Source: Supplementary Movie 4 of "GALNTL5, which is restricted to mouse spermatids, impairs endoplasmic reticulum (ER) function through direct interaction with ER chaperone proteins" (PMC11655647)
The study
The authors use GC-2spd(ts), a cultured cell line derived from mouse spermatocytes that does not normally express Galntl5. They made lines in which tagged GALNTL5 is switched on by adding the chemical cumate, and ask what its expression does to the cells.

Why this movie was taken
It is the control for the inducing chemical. It shows normal GC-2spd(ts) cells, without the inducible GALNTL5 construct, in medium containing cumate. There is one panel, phase contrast only, with no fluorescent marker. Filming starts 24 h after cumate was added; frames are 15 min apart, 190 frames, covering about 48 h. The printed clock (hours and minutes) runs from 24h00m to 71h15m. Cells were kept at 37 °C under 5% CO2 in a stage-top chamber. No scale bar is visible in the frames supplied, and no scale is given for this movie.

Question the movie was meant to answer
Does cumate by itself affect the growth, shape or survival of normal GC-2spd(ts) cells over this period?

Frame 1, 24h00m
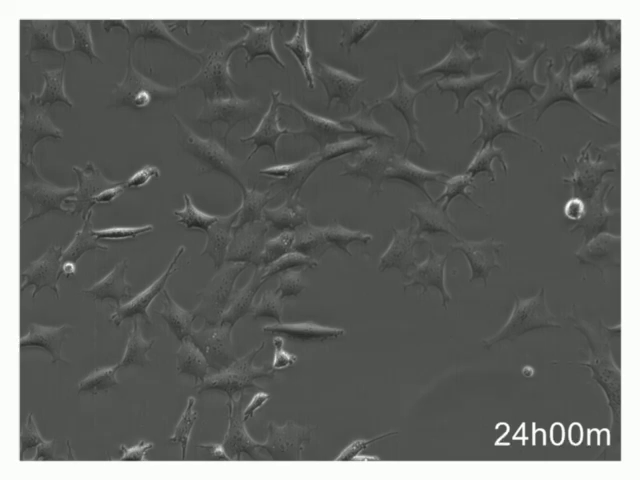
GC-2spd(ts) cells are spermatocyte-derived, but they were immortalised with SV40 large T antigen and a temperature-sensitive p53, and in culture they live as adherent, crawling, dividing cells. Actin-driven protrusions and adhesions to the dish hold them flat; they retract and round up to divide, and also when they detach or die. In cumate-inducible systems, cumate normally releases the CymR repressor from its operator. These cells lack the inducible GALNTL5 construct, so the drug has no intended target, and any loss of growth, shape or survival would point to cumate itself or to the culture and imaging conditions.

After 24 h in cumate, the population is mostly attached and well spread. Many cells are polygonal or stellate with several tapering processes, while others are narrow spindles, probably polarised for migration or less spread. They touch and overlap in a loose central cluster but leave wide bare areas, so the culture is subconfluent and has room to grow. The flat cells' dark cytoplasmic granules are probably vesicles or other organelles. A few cells are round and phase-bright because they are thick; they could be mitotic, dying or loosely attached, and only later frames can separate these. Nothing suggests widespread toxicity, although one frame cannot show growth rate.

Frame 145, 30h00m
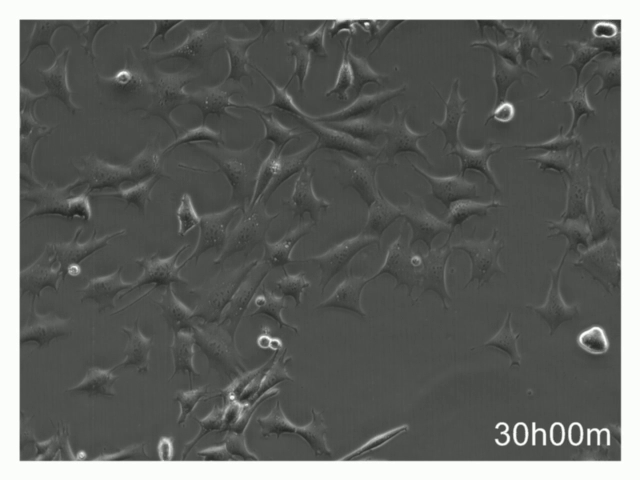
The GC-2spd(ts) cells keep dividing in cumate. The large, isolated cell in the bare area is round by 25h45m, cleaves at 26h15m, and two smaller flat cells have spread in its place by 26h45m; they then crawl apart. Another flat cell near the lower cluster does the same, round at 28h, cleaved at 28h15m and a spread pair from 28h45m. Probably mitotic kinases loosen adhesions and stiffen the actin cortex, then the daughters re-adhere and spread within about half an hour of cleavage.

This sorts out the earlier round cells. The largest one at 24h was mitotic: it is a doublet by 24h15m and two narrow cells by 25h. Two smaller ones stay round for six hours, too long for normal mitosis, so they are probably dead or detached. The bright small doublet has a different origin: a spindle cell, unmoving since 24h, turns between 29h15m and 29h30m straight into three small lobes, then two. With no smooth sphere first, abrupt death by blebbing is as likely as division. The very large rounded cell is also unresolved.

Meanwhile the flat cells keep reshaping and migrating, so cumate causes no evident general arrest or die-off so far.

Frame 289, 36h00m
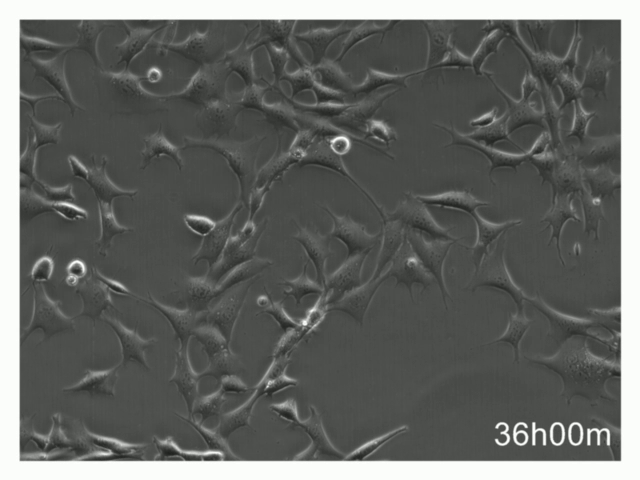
The GC-2spd(ts) cells are still completing divisions in cumate. Beside the thick, poorly spread cell left of centre, one cell is round at 32h, forms a cleaved pair by 32h45m and is flat by 33h15m. The rounded cell at upper right becomes lobed and then a doublet at 31h, then spreads, so it was mitotic. The two lobes left by the collapsed spindle cell draw back into one round body by 30h15m, which loses its brightness against the neighbouring strand by 31h. Whether that cell re-attached or died is open, but two daughters are not seen.

The very large rounded cell survived: it is pinched into two unequal lobes by 30h30m, blebs at 30h45m, and by 31h30m has spread into what looks like one broad, granular cell. A furrow that began and then regressed, leaving a polyploid cell, fits best, although overlapping daughters are possible. One such cell cannot implicate cumate.

Several small round bodies persist and seem to ride on flat cells, supporting dead cells or remnants. Meanwhile, migrating cells gather into strands around arched bare spaces, probably through contact and contractile tension. Growth and motility continue without widespread death.

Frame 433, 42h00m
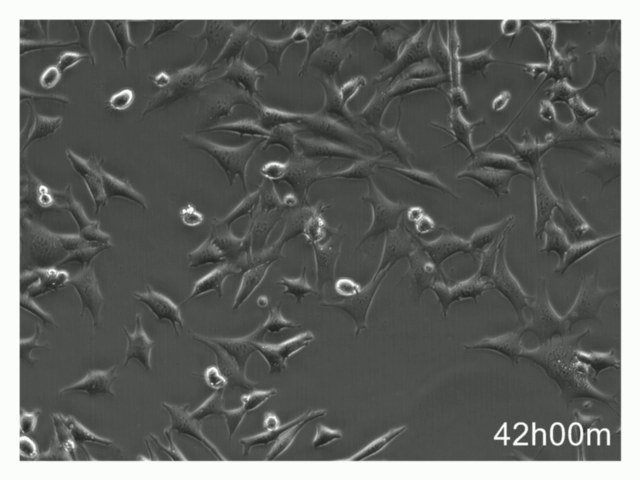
The GC-2spd(ts) cells keep dividing in cumate, but some now fail to recover a flat shape. Right of centre, one cell stays round from about 37h until 38h45m, is a doublet at 39h and has flattened by 40h, a successful division. Another round cell becomes a pair at 42h, its outcome still open.

Left of centre, two neighbours round up almost together: the thick cell, and the flat cell beneath it, which becomes a sphere between 36h45m and 37h. The lower one becomes a doublet at 38h30m and spreads as two attached cells by 39h. The upper one pinches at 37h45m, but its parts come back together around a bright inclusion by 38h45m. It stays small and is lobed and granular by 42h, so its division probably failed and left an injured or dying cell. Nearer the centre, a cell blebs from 36h30m and from 41h lies partly flattened as a granular patch; death or very slow re-spreading could explain it. With no matched cumate-free comparison here, these losses could be background culture or imaging stress.

The strands noted at 36h were transient: migrating cells break them up and partly fill the arched space, so most of the population remains adherent and motile.

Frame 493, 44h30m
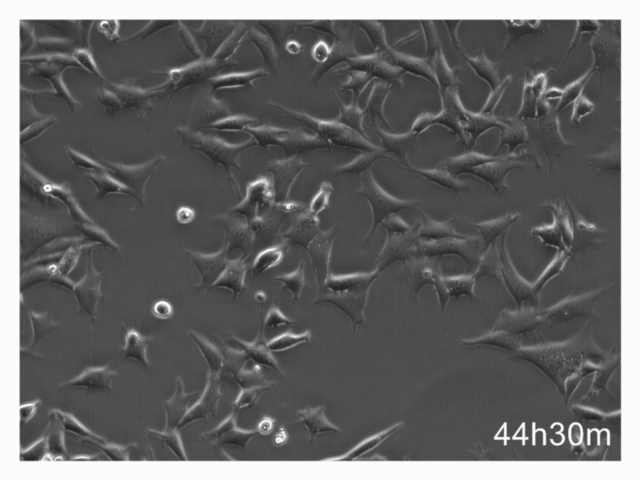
Cumate-exposed GC-2spd(ts) cells are dividing in a burst, and most rounded cells recover. The pair left open at 42h00m flattens by 42h45m, so that division succeeded. The doublet in the lower cluster re-spreads over a similar time, and the bright round cell at upper left has cleaved by 43h00m, then flattens by 43h30m.

Two flat cells round up by 42h45m. The lower-left one forms a doublet at 43h30m; the central one is lobed at 44h00m, then elongates, though its daughters are hard to separate. A neighbouring spindle rounds between 43h45m and 44h00m, probably entering mitosis. The three-lobed cell below centre re-spreads without two clear daughters, perhaps another irregular division or simply overlap.

The granular patch near the centre becomes a coherent, tapered cell by 42h45m, so a long-blebbing cell can recover. The small cell left of centre stays round, still suggesting injury or death. Near the bottom, a flat spindle still attached at 43h30m is replaced by a grape-like granular body at 43h45m, which shrinks to a compact bright remnant by 44h30m. Collapse within one 15-minute step, with no smooth sphere first, is probably apoptosis.

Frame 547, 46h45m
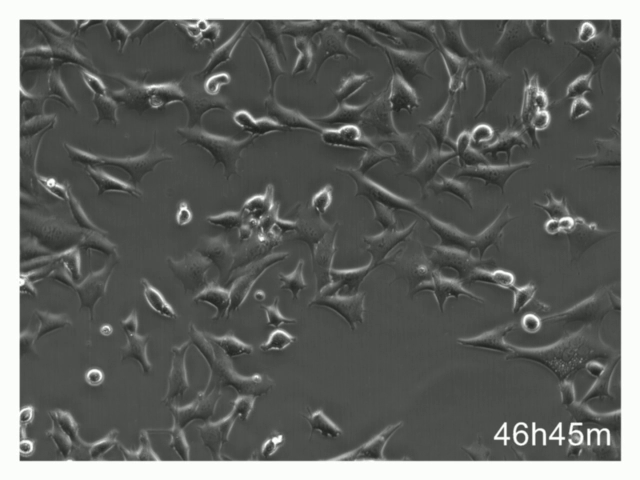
The GC-2spd(ts) cells keep entering mitosis in cumate, with a fresh wave of rounding across the field. At far right, one crumpled cell is round by 45h15m, elongates from 46h00m and is a cleaved pair at 46h45m, a normal-looking division. The spindle at upper centre rounds between 45h30m and 46h00m and is bean-shaped by 46h45m, probably starting cytokinesis. Other spread cells have just rounded and remain unresolved, including one beside the large granular cell.

Some rounded cells recover without two clear daughters. The round cell left of the lower cluster blebs strongly at 46h00m yet is a tapered, attached cell by 46h45m, so blebbing here need not mean apoptosis; cortical contraction at mitotic exit is a likely cause. In the central cluster, a flat cell retracts, then pinches and blebs, but overlap hides its fate.

Near the bottom, a thick round cell meets the compact remnant of the collapsed spindle at 45h15m and from 46h00m stays joined to it, elongating without flattening. It may be clinging to the corpse or beginning to engulf it, but neither can be told in phase contrast. The small cell left of centre still fails to spread. Losses remain few, so cumate shows no obvious block to division.

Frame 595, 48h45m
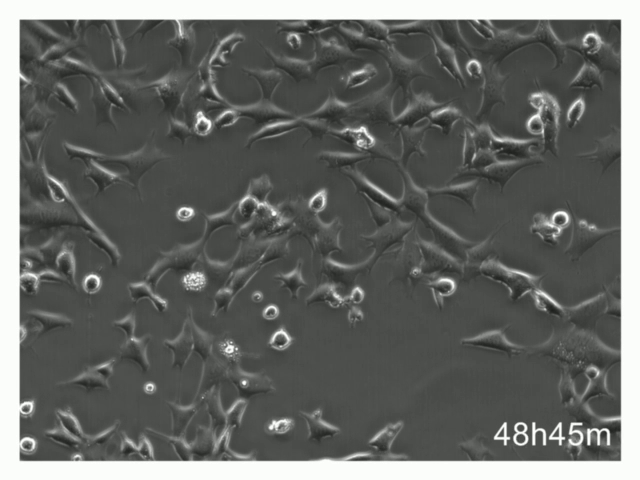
The GC-2spd(ts) cells are still completing divisions in cumate, though deaths become plainer. The bean-shaped cell at upper centre becomes an unequal doublet by 47h00m and gives thin, attached cells by 48h45m. The oval cell in the right-hand strand pinches into a dumbbell by 47h00m, then flattens by 47h45m, as expected when new daughters rebuild adhesions. The round cells at lower left and beside the large granular cell also re-spread. Other flat cells have newly rounded, including one with a trailing process that is probably still anchored, so mitotic entry continues.

At far right the cleaved pair becomes irregular: one partner blebs, and the other shrinks to a small bright body by 47h30m. The flat cell above them disappears as a large smooth sphere takes its place at 48h00m to 48h15m, so this is a neighbour entering mitosis beside them. The lobed cell at upper centre-right also blebs at 48h45m; delayed mitotic exit and death both remain possible.

Near the lower cluster, three flat cells collapse where they stand into grape-like granular bodies, at 48h00m, 48h15m and 48h45m, each within one 15-minute step. This is probably apoptotic blebbing. Most cells stay attached and motile, so there is no widespread die-off.

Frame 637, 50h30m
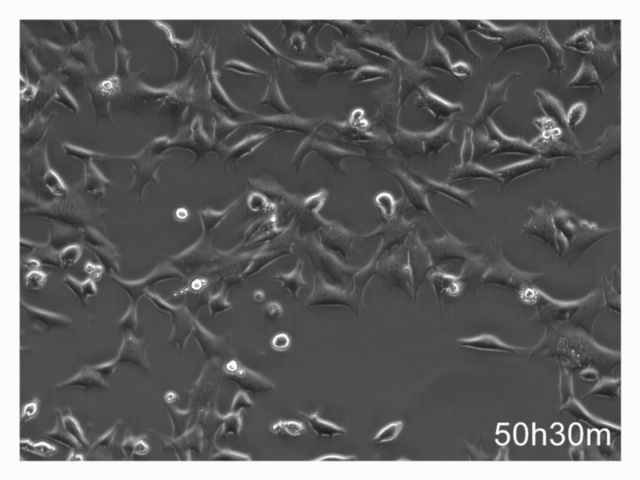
GC-2spd(ts) cells are still entering and leaving mitosis in cumate, while a few break down. The central spindle retracts to an oval by 49h00m and a sphere by 49h15m. It elongates from 49h45m and is keyhole-shaped at 50h30m, perhaps in late division, although two daughters are not yet clear. The anchored round cell lobes at 50h00m, then starts to flatten. Its retained process probably gives it a track for re-spreading.

At far right, the blebbing partner of the earlier pair spreads into a broad flat cell by 49h15m, so at least one daughter recovers. The neighbouring sphere loses its smooth outline from 49h15m and flattens by 50h30m into slender attached cells, probably a second division in the same spot. The lobed upper centre-right cell also flattens by 49h15m, leaving a bright body that shrinks.

Meanwhile, the granular bodies near the lower cluster condense or fade, two into compact bright remnants and one of these trailing beads, which strengthens the case for apoptotic fragmentation. Another granular body appears on the right strand at 49h30m, and at upper left a spindle still attached at 50h00m is a granular ball at 50h15m. Deaths are rising slightly, but most cells remain spread and motile, and cumate cannot be singled out as the cause.

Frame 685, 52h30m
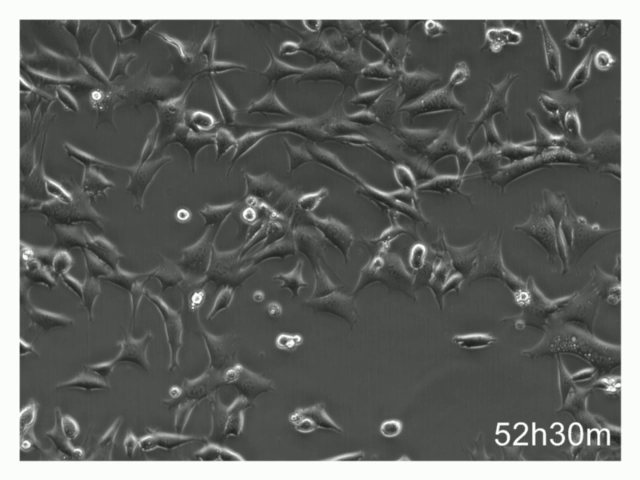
GC-2spd(ts) cells start another wave of division in cumate, and several finish the sequence. The central keyhole-shaped cell lobes from 51h15m and is flat by 52h15m, apparently as two overlapping cells; it was rounded for about two and a half hours. Just below it, a separate flat cell pulls in by 51h30m and is a sphere by 52h00m, still joined to its neighbour by the stretched process it left behind, a retraction tether rather than an intercellular bridge. Between 52h15m and 52h30m it becomes one flattening and one small round cell, so this division takes only about an hour. Among the upper-right cells, one is round at 51h00m and a doublet by 51h45m; a second is round at 51h30m and lobed at 52h30m. Right of centre, another flat cell rounds by 51h30m and elongates by 52h30m, probably in anaphase. The lobed cell on the upper strand and the granular doublet at left both re-flatten by 51h30m, so blebbing again precedes recovery.

Other cells fare worse. The upper-left granular body condenses to a bright core with scattered fragments, consistent with apoptosis, and a round cell in the central cluster turns granular, then shrinks. Even so, division and attachment still predominate.

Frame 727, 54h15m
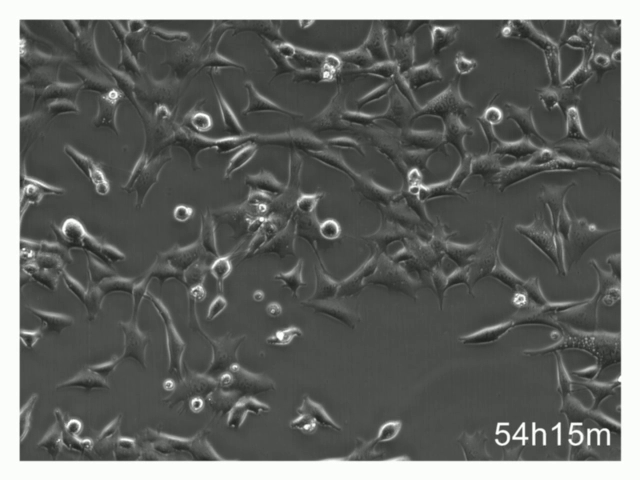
The GC-2spd(ts) cells keep cycling in cumate, and one cell shows the run-up to mitosis clearly. A broad flat cell at left pulls in its margins at 52h45m, is nearly spherical with short retraction fibres by 53h15m, and stays round at 54h15m. Adhesion loss plus cortical contraction probably drives this, and its large size may mean extra DNA. The cell above it, beside the bare area, retracts to an oval on a retained process by 53h30m and is pinched at 54h15m, probably in cytokinesis. The elongated cell right of centre lobes at 53h00m, then flattens, supporting the anaphase reading. Several other cells have newly rounded.

The round bottom cell becomes teardrop-shaped from 54h00m and is re-anchoring, with no second daughter evident. The oval upper-left cell stays round throughout, possibly delayed in mitosis.

A round body in the central cluster breaks into irregular bright pieces at 52h45m. By 53h45m a flattening cell lies at the same site with one small bright body beside it, so violent blebbing at mitotic exit is as likely as death. Granular bodies in the upper cluster and right strand could be blebbing daughters or dying cells. Elsewhere, most cells remain spread.

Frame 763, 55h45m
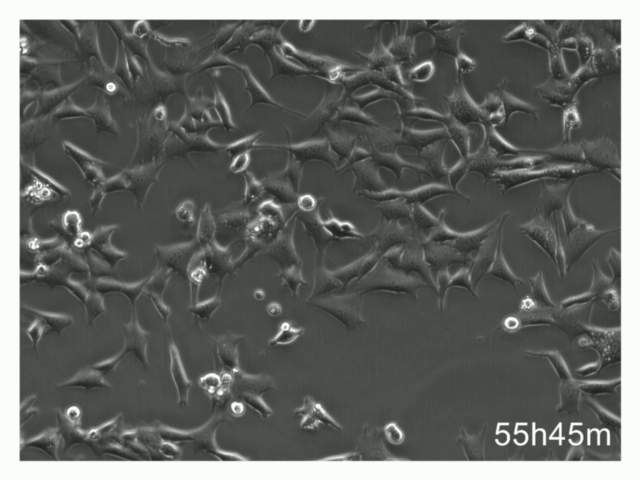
Mitotic exit dominates this interval in the cumate-exposed GC-2spd(ts) cells, although not every division looks regular. The round cell right of the central cluster lengthens by 54h45m, is a doublet by 55h15m and is flattening at 55h45m, a clear division. The upper-right round cell lobes at 55h00m and then re-spreads. The oval upper-left cell blebs at 54h30m and then flattens, so any mitotic delay ended in recovery. The pinched cell on a retained process flattens along it by 54h45m, its second daughter not clear.

The large left cell elongates at 55h00m, then forms one big lobe and two small round bodies by 55h45m. Uneven cleavage is possible, perhaps multipolar if it carries extra DNA, but so is breakdown.

The small cell alone in the bare area, round since its failed division near 38h, turns granular at 55h15m and abruptly loses its brightness by 55h45m. Membrane rupture and loss of contents would explain this, so it has probably died. The left-edge granular cell could be blebbing at exit or dying.

Meanwhile, the right-hand spindle retracts into a sphere by 55h30m, and the bottom teardrop rounds fully by 55h00m, probably entering mitosis rather than re-anchoring. Proliferation continues in cumate, with scattered losses.

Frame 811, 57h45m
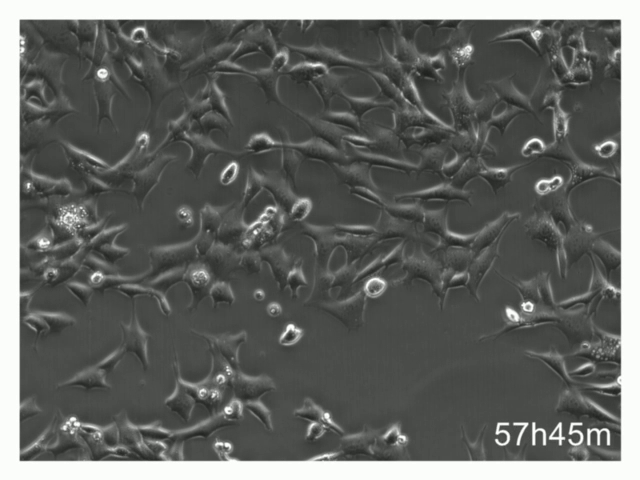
Several GC-2spd(ts) cells leave mitosis in cumate, while others enter it together and a few probably die. The doublet right of the central cluster has flattened by 56h15m, completing that division. The upper-right oval cell lobes from 56h15m and re-spreads after 57h00m. The round bottom cell pinches by 56h45m, then re-anchors with a small bright body beside it, which supports mitosis.

In the right-hand strand, parallel spindles retract, and three cells there are round by 56h45m. One is a dumbbell at 57h45m, probably in cytokinesis; the others are still open. Near-synchronous rounding could mean related cells at similar cycle stages, and their retraction breaks up the strand.

The large left cell has become a diffuse granular mass by 57h00m, favouring breakdown over uneven cleavage, perhaps after failed mitosis. The right-hand sphere shrinks and brightens without dividing, so death now seems likelier than mitosis. A top-edge cell turns granular by 56h15m and does not recover. Losses are therefore visible, but most cells remain spread, and cumate cannot be singled out.

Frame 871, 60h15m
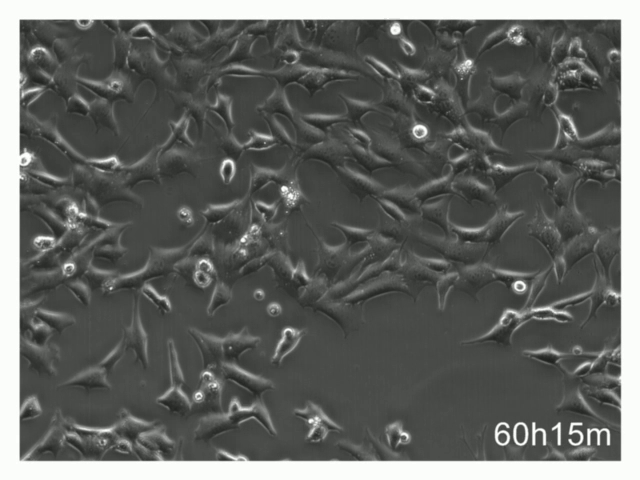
The three GC-2spd(ts) cells that rounded together in the right-hand strand now leave mitosis in a staggered run, still in cumate. The dumbbell flattens by 58h15m, as its upper neighbour becomes a doublet; the far-right cell blebs and lobes, and all three sites are spread by 59h45m. Their daughters re-adhere and reconnect the strand, so its break-up was a temporary cost of mitotic rounding. The round cell right of centre elongates at 58h30m and flattens by 59h00m. In the lower central cluster, the granular cell rounds at 58h30m and is a doublet from 59h00m, but still has not spread.

Other cells fare worse. The central oval cell turns granular at 58h00m and shrinks to bright fragments, probably apoptosis, and the large left mass dwindles to remnants, supporting breakdown. The right-hand sphere loses its round outline at 58h00m and falls into a row of beads by 58h30m, so it died rather than divided; the smooth bright body above it is the older remnant of the right strand. A cell at upper right rounds at 58h30m and stays compact, its fate open, as does the oval cell in the upper bare area. Division still clearly continues alongside these losses.

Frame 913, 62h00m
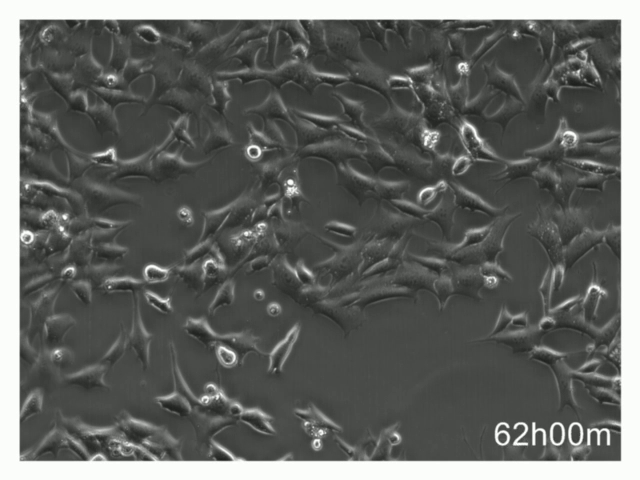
Several more cumate-exposed GC-2spd(ts) cells enter mitosis, while at least one probably dies. In the lower-left strand, a flat cell contracts from 61h15m and is round by 62h00m, with a process still anchoring it to the strand. A cell near the lower bare area rounds by 60h45m, and the oval cell in the upper bare area is spherical by then, drifting intact toward its neighbours. Their divisions remain open.

The doublet in the lower central cluster loses its cleft by 60h30m and becomes one blebbing, slowly flattening mass, so its two lobes may have been blebs, failed cytokinesis or overlapping daughters. The upper-right compact cell turns granular only at 62h00m, after over three hours round; death or late mitotic exit would fit.

At far left, an attached cell crumples at 60h30m, is a small ring by 61h00m and fades to a remnant, probably rapid death. On the right, the old bright remnant, left by the granular body of 49h30m, turns granular again and shifts onto the strand by 61h15m as an adjacent process shortens, probably carried passively as a corpse. Most cells remain spread.

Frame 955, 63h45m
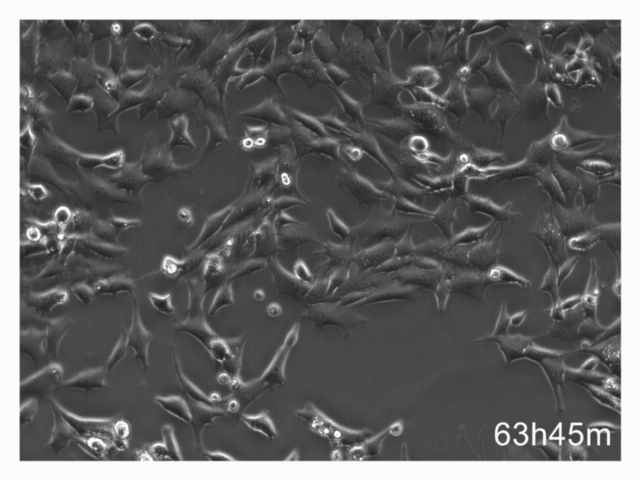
Mitosis runs quickly in one GC-2spd(ts) cell above the arched bare space, still in cumate. The flat spindle retracts to a teardrop at 62h15m, rounds by 62h30m, elongates by 63h00m and is pinched into unequal lobes at 63h30m. By 63h45m the larger lobe has flattened and the smaller stays round, consistent with a division in which one daughter re-adheres first.

The round cell by the lower bare area blebs at 62h30m and then re-spreads, supporting mitosis although two daughters are not clear. The anchored lower-left cell is only now becoming lobed. More cells round up, including one in the lower-left corner.

The upper-right granular body condenses to a small bright remnant by 62h30m, so death now looks likelier than late mitotic exit. A neighbouring flat cell then contracts into a sphere by 63h30m, probably entering mitosis. Two small bright bodies lie where the drifting sphere reached its neighbours, perhaps its fragments, though small daughters remain possible. Division and loss continue side by side, and most cells stay spread.

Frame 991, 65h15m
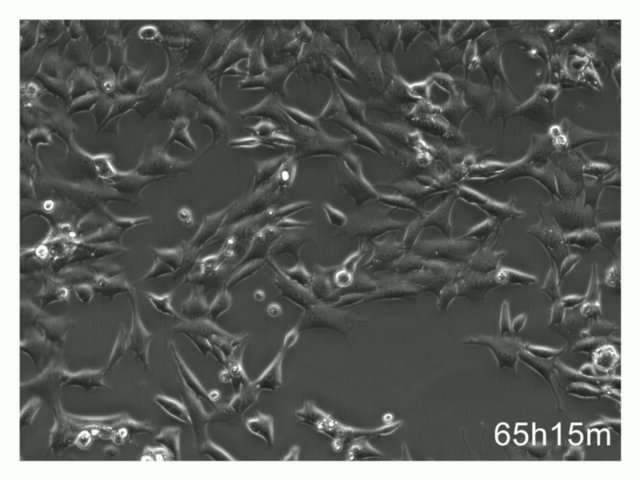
The GC-2spd(ts) cells largely complete pending divisions in cumate, while others contract anew. The two small bright bodies I suspected were fragments flatten from 64h15m into a pair of slender, attached cells, so they were daughters and the drifting sphere probably divided. The anchored lobed cell re-spreads along its process by 64h30m, although a second daughter is hard to separate. At left, the larger round cell holds its shape until 64h30m, splits into lobes at 64h45m and quickly flattens, probably because cortical tension falls as adhesions rebuild after mitosis.

Below the arched strand, a flat cell pulls inward from 64h30m and is round by 65h15m, probably entering mitosis. The very large granular cell at the right edge rounds up with a blebbed surface from 64h45m; mitosis of a polyploid cell or death could explain this.

The upper-strand sphere becomes irregular and granular by 65h15m, its fate open. Most cells remain spread.

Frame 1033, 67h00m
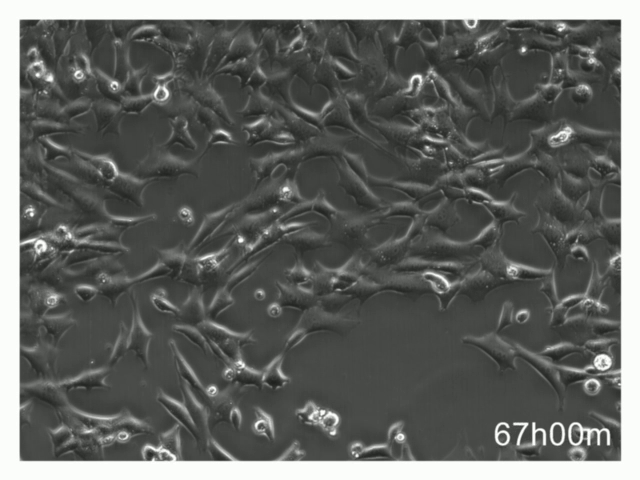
The GC-2spd(ts) cells keep dividing in cumate, and a resolved case sits below the arched strand: the cell that was round at 65h15m becomes lobed at 65h45m and is flat by 66h30m, supporting mitosis, though overlap obscures its daughters. Another cell farther along the strand bulges at 65h45m, is oval by 66h00m and pinched at 66h30m, then elongates, probably dividing as well. In the upper-left cluster, a flat cell gathers inward at 65h45m and is rounded by 66h15m; at 67h00m it still has a narrow stalk, probably an adhesive tether to guide re-spreading.

Losses also continue. The very large right-edge cell shrinks to a compact, bright sphere without cleaving, so death now looks likelier than polyploid mitosis. Near the bottom, a long band of attached cells that carries older bright remnants snaps between 66h45m and 67h00m. One end keeps an angular attached margin and the middle recoils into a round cell among the remnants, so tension release or mitotic rounding fits as well as injury. A smooth sphere at upper left turns granular at 66h30m and leaves a small bright body; death or blebbing at mitotic exit could fit. Most cells remain spread.

